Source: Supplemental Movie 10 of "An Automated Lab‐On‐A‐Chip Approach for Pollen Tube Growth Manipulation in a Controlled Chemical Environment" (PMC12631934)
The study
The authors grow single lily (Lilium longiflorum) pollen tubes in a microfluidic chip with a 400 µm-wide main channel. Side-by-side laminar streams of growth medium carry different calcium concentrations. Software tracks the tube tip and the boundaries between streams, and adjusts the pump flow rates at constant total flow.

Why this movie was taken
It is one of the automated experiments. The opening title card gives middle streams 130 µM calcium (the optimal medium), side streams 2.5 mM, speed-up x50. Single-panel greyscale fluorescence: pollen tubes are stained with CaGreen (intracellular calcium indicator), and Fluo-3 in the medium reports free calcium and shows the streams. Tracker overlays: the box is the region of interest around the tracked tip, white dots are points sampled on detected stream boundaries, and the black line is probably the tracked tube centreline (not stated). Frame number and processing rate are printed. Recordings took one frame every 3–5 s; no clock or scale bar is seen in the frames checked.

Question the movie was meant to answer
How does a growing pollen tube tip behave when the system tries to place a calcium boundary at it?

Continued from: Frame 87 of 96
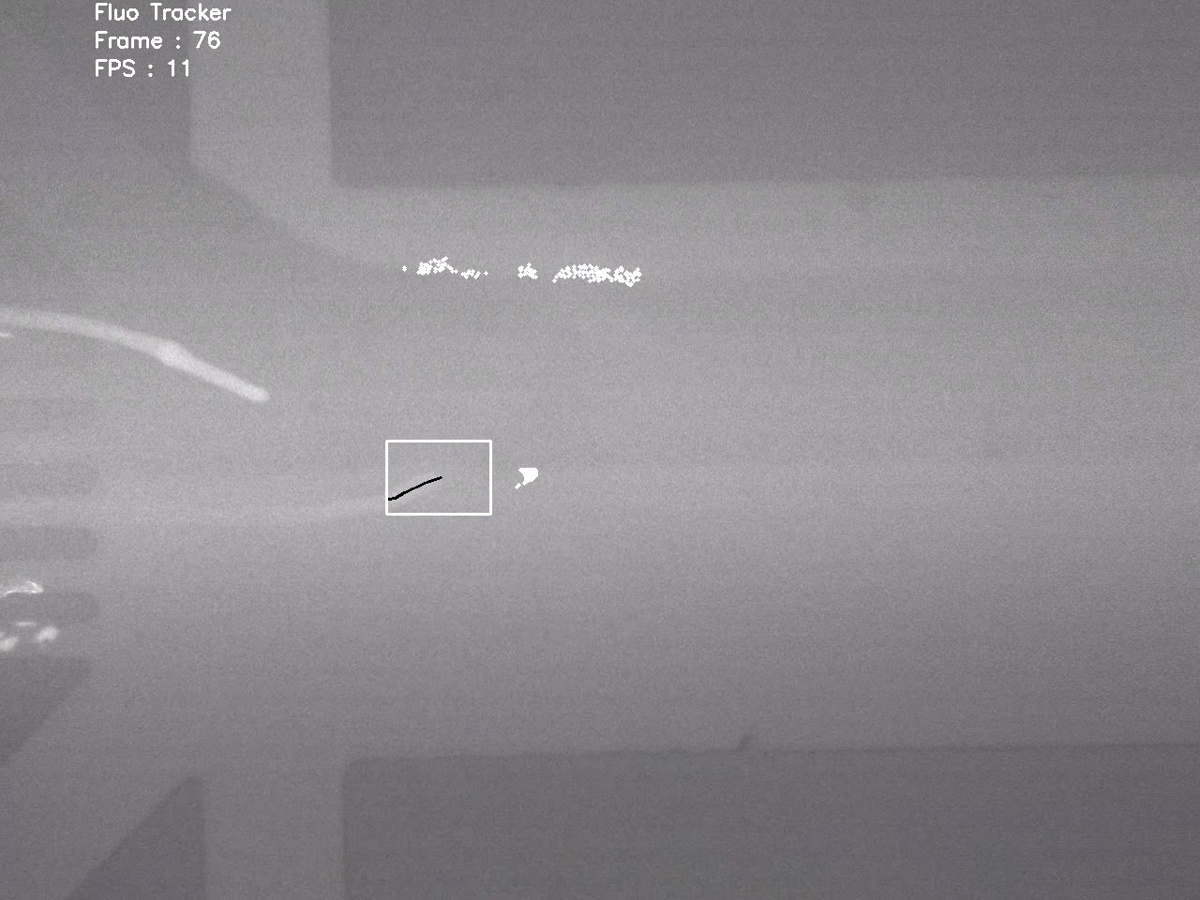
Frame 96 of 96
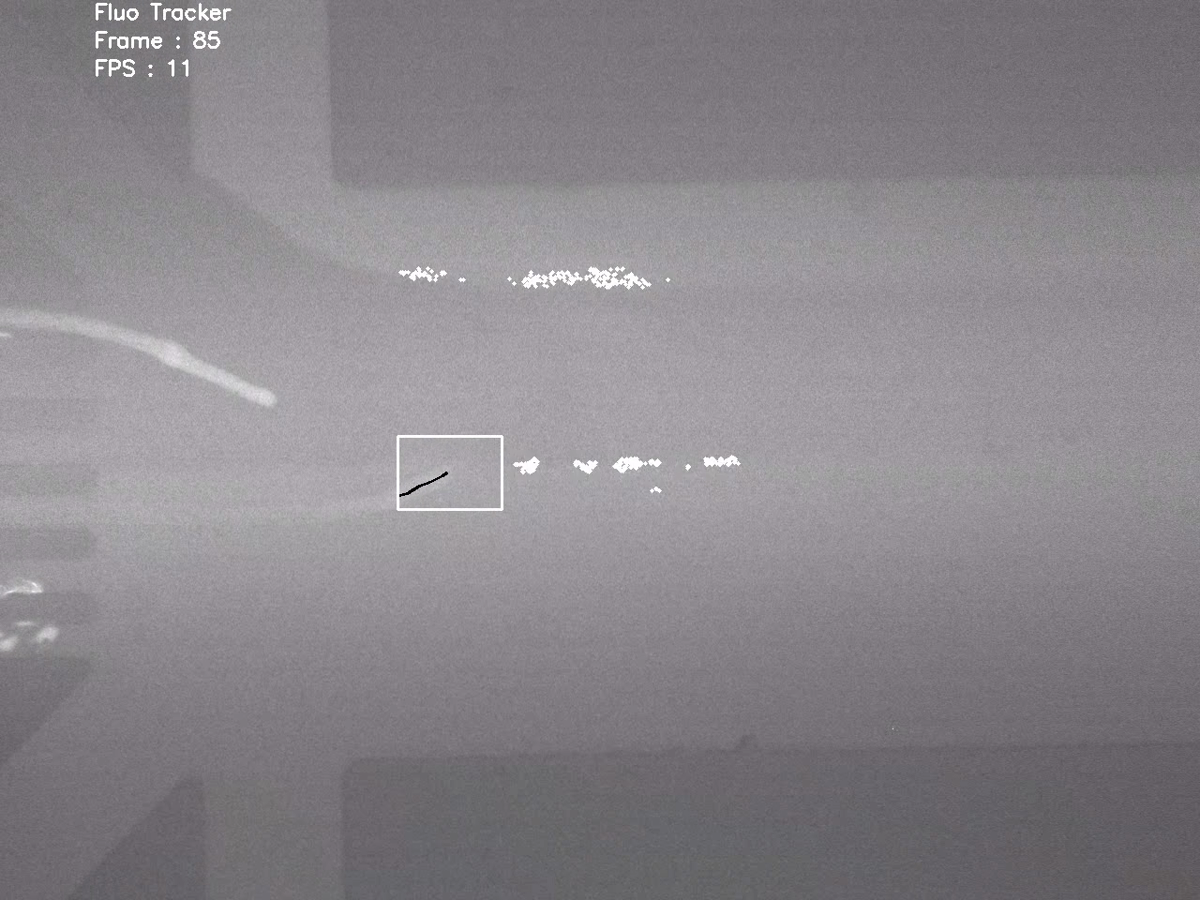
The tracked tube ends the movie still growing along its bent axis, with the calcium boundary within a tube diameter of its apex. Its tip gains about 6–7 µm, roughly 8–15 µm/min at 3–5 s per frame, and the neighbour about 5 µm. Vesicle fusion and turgor-driven wall yielding therefore continue without a stall.

The Fluo-3 step comes to about 5 µm from the tip's axis, then returns to about 8 µm as it moves some 3 µm toward the middle stream, matching the tip's own sideways growth. The far boundary moves inward by about 4 µm as well, so the middle stream is narrowing and flow steering, not only detection noise, is probably adjusting the interface. The apex ends on the 2.5 mM side, with its inner flank nearest the 130 µM medium.

The terminal slant, 22–26°, stays within jitter. Over the whole run the tip turned by about 16° toward the 130 µM medium shortly after the boundary crossed it, then held course. That fits weak avoidance of high calcium, or wandering stabilised by apical polarity; one tube without a uniform-calcium control cannot decide. CaGreen never resolved an apical response.

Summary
A lily pollen tube grows only at its apex, where vesicle fusion supplies wall and membrane while turgor stretches soft pectin. Calcium acts both inside, on fusion and polarity, and outside, on wall stiffness. The printed counter runs from 9 to 85, or about 4–6 min at 3–5 s per frame.

The tracked tube first grew in the 130 µM middle stream. By counter 21 flow steering had brought the 2.5 mM boundary to about 10–13 µm from its apex, and around counter 27 the boundary crossed the tip's line. From then on Fluo-3 shows the apex inside the 2.5 mM stream, with the interface usually 5–14 µm beyond its axis on the mid-channel side. At about counters 34–36, some 25–45 s after the crossing, the tip began bending toward the middle stream; its slant rose from about 8° to 25° by counter 48–50 and then held. From counter 21 to 85 it advanced about 55 µm, or 10–17 µm/min, without a visible stall. Vesicle supply and wall yielding therefore kept pace.

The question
The movie answers partly. When the boundary is moved across it, the tip keeps growing, turns by about 16° down the calcium gradient toward the optimal medium, then holds a straight course. Frame 33 shows the approach, frame 45 the apex just inside the high-calcium stream, frame 57 the bend, and frames 75 and 96 continued growth along the steeper slant.

Companion recordings make avoidance more plausible: with 7.5, 10 or 20 mM side streams, tips also turn toward the 130 µM stream, by about 50–60° in the two measured automated runs at 10 and 20 mM. The smaller turn at 2.5 mM would fit a graded response, but the tubes, starting headings and exposure times differ.

The movie does not show that calcium caused the bend. The tip already slanted that way, flow shifted together with calcium, and only one tube was steered, with no uniform-calcium control. CaGreen was unreadable at the apex, so the internal response is unknown. Growth arrest or a sharp turn did not occur.

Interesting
1. The neighbour, left in the middle stream, also slants toward mid-channel, but its heading eases slightly, from about 28° to 24°, while the tracked tip steepens. A shared inward flow is therefore a poor explanation for the new bend. The tracked tube's older wall did shift about 3–4 µm inward, against some 26 µm of sideways tip movement, so flow may add a little. Confidence: high for the different trends, low for the cause. Test: move the boundary with equal calcium in all streams, tracking marks on the wall.

2. The tracked shank loses CaGreen contrast after the boundary crosses it: about 50 µm behind the tip it falls from roughly 15% to 8% above the side-stream medium. The medium there stays steady after the crossing and the neighbour stays bright, so brighter medium, lamp dimming or distance from the tip cannot explain the fade. Dye loss, faster bleaching or lower shank calcium could. Confidence: high for the fading, low for a calcium change. Test: a ratiometric, genetically encoded sensor without Fluo-3 in the medium.

3. The neighbour's bright, slightly swollen shank region stays in place while its tip advances about 49 µm, as tip growth predicts. It may record an earlier slowdown or turn that left a wider wall. Confidence: high for its fixed position, low for its origin. Test: image from emergence with pectin and callose stains.

